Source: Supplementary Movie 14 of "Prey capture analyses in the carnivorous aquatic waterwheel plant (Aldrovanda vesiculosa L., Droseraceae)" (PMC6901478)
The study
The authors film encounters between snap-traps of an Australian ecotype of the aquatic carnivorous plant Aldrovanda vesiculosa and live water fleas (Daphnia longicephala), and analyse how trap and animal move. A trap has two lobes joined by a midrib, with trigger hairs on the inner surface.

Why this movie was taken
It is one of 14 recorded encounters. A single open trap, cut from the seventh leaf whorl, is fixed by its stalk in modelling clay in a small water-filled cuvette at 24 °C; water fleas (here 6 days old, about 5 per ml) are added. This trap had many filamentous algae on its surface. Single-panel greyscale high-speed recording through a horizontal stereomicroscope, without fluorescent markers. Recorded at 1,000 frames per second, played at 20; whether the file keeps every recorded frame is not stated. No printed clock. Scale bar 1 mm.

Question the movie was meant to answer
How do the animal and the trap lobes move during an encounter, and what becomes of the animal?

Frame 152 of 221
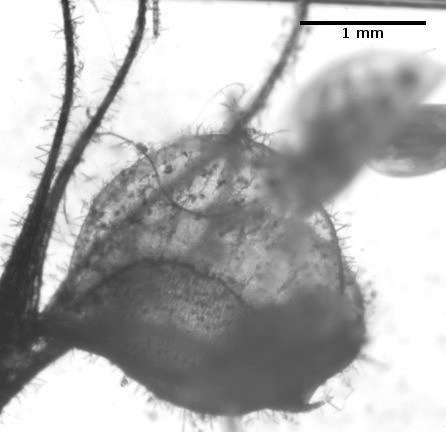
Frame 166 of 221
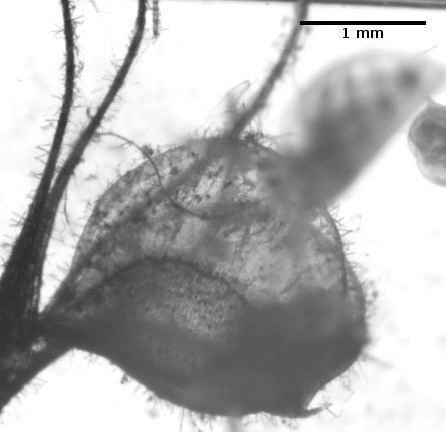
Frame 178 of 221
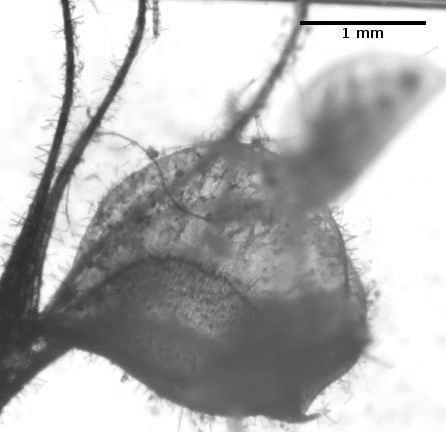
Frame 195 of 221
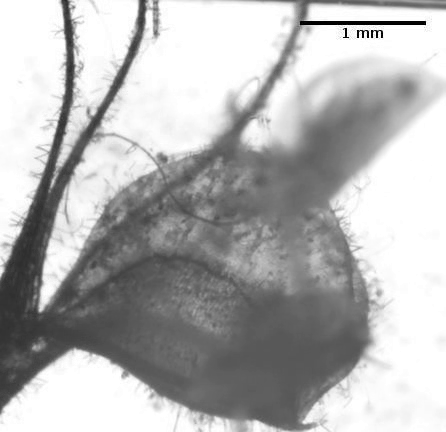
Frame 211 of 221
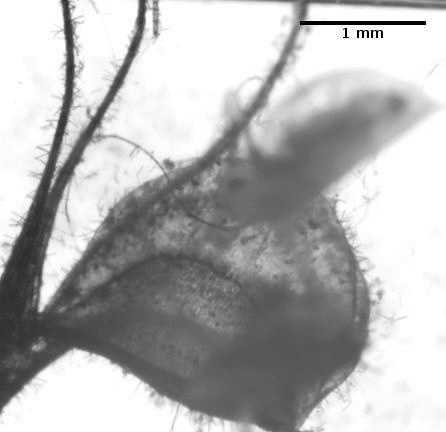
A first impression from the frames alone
The trap starts closing but moves at a slow, nearly constant pace and stops well short of a snap. Seen: everything is still until about frame 133. The far lobe then slides distally and sinks, the near lobe face rises and the midrib tip swings out of the gape. The lobes are still wide apart at frame 221, with the projected gape about a third narrower, and there is no late acceleration. Known: Aldrovanda closure is reported at roughly 20-100 ms. Inference: the file clock is probably not the cause, because the flea's power stroke in the same file lasts about 30 frames, a plausible duration at about 1 ms per frame. A steady rate suggests that turgor-driven midrib bending runs without the fast elastic release, or against a load such as algae, an enclosed animal or water drag. It could be a graded or failing closure rather than all-or-none. The recording ends before completion, so a late snap is possible.

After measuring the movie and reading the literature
Waterwheel trap closed slowly at steady pace
One algae-covered waterwheel trap (1 of 6 films measured) closed at a slow, almost even pace without a snap-like burst and was still moving when the film ended; the authors already list it as their longest closure (104 milliseconds) and note the algae.

What cannot be tested comes first: there is no footage after frame 221, no algae-free or turgor control for this trap, and no 3D lobe angle. Cause and mechanism are therefore inference from one event.

Waterwheel traps normally shut in a burst. The first reader saw this one start late, move slowly and evenly, and remain partly open. The slow motion is real. Landmarks are still until about frame 130 and clearly moving by 136, while stalk and bristle stay put. Across 65 tracks the median speed peaks at 0.38 px per frame and stays above half of that for 80 frames. It is not strictly constant: lobe-speck speed dips near frame 165 and rises by roughly half towards 195, and three of four lobe points slow in the last ten frames.

In 5 of 5 other films the same measurement finds a burst: above half-peak for 10 frames in PCA 11, 18 in PCA 13, 17 in PCA 5, 31 in PCA 7 and about 28 in S15 (14 kept frames). The profile is thus flat in 1 of 6 films. PCA 7, however, has a lower peak speed and a longer 10-90% time than PCA 14, so PCA 14 is not the slowest on every measure. The clock appears sound: no frames repeat, and 10-90% times in four films keep the order of Table 1, at 1.1-1.3 times its values.

Two parts of the observation fail. The trap does not stop; it is still moving at the last frame. 'Wide apart' is not shown, since the rims approach from 17 to 10 px in the only row measured reliably and closed PCA 11 also shows two rims. A dark diagonal is probably a foliar bristle being uncovered (inference).

The authors had noticed the slowness. Table 1 gives 104 ms, the longest; the text flags PCA 5, 7 and 14 as algae-laden outliers and suggests algae may affect snapping speed. Fig. 3 labels what seems to be this same last frame a closed trap. Fig. 5 plots only the prey. My 88-90 frames fall short of their 104 ms, unexplained.

Best explanation: an ordinary but slow closure of a loaded or weak trap. Algal drag is plausible; turgor, cutting damage or a second blurred flea could contribute. Smooth closure without acceleration is known in Venus flytrap seedlings, and slower Aldrovanda snapping in cold water. The primary Aldrovanda mechanics paper could not be opened. What is left is the flat speed profile of a single trap, of low interest until the nine unopened films and a cleaned trap are measured.

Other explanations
1. Stretched or duplicated clock, about 3%: no repeated frames, other films' frame counts roughly fit Table 1.
2. Graded or failing closure that never seals, about 10%: for, only partial movement is seen; against, the authors label the last image closed and no arrest is recorded.
3. Slow first stage with a later snap after frame 221, about 5%: against, the authors time closure at 104 ms and their last image matches about frame 221 by eye; three of four lobe points slow at the end. Needs a longer recording; cannot be run.
4. A second blurred flea over the right of the trap as a load, about 15% as contributor: it shifts freely in frames 1-26, and whether it is inside or in front cannot be told.
5. Low turgor, age or cutting damage, about 30%: not separable from algae here.
6. Rigid rotation or drift, under 3%: references stable.
Causes 4, 5 and algae can act together, so these do not sum to 100%.

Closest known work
PMC6901478 (source, opened): nearest; the same event, with its duration, outlier status and algae. Left as new: only the flat speed profile of one trap.
PMC4902084 (opened, passages): Dionaea seedling traps close slowly and continuously without noticeable acceleration, some incompletely; same smooth profile, different species and mechanism.
PMC8150269 (opened, passages): review; Aldrovanda combines hydraulic and elastic drive and snaps more slowly in colder water; different factor.
PMC5966597 (tried, not in the open collection): primary Aldrovanda mechanics paper, so its closure curves were not checked.

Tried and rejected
Duplicate frames: none. Drift: none of note. Slow pre-movement from about frame 117 that would explain 104 ms: not found (0.1-0.2 px before frame 130). Automatic scale-bar lengths were wrong or missing for some films, so profile shape and frame counts are compared rather than mm. The end-speed comparison is biased, because other films run past closure while PCA 14 is cut off; width above half-peak is the fairer measure. The rim-gap finder was unstable, and only row 290 is quoted. The first grid run included flea tracks and, for PCA 7, started after onset; repeated with a filter in a check, where some stray tracks may remain. Tests needed but not possible here: footage after frame 221, algae removal, turgor control, 3D lobe angle.

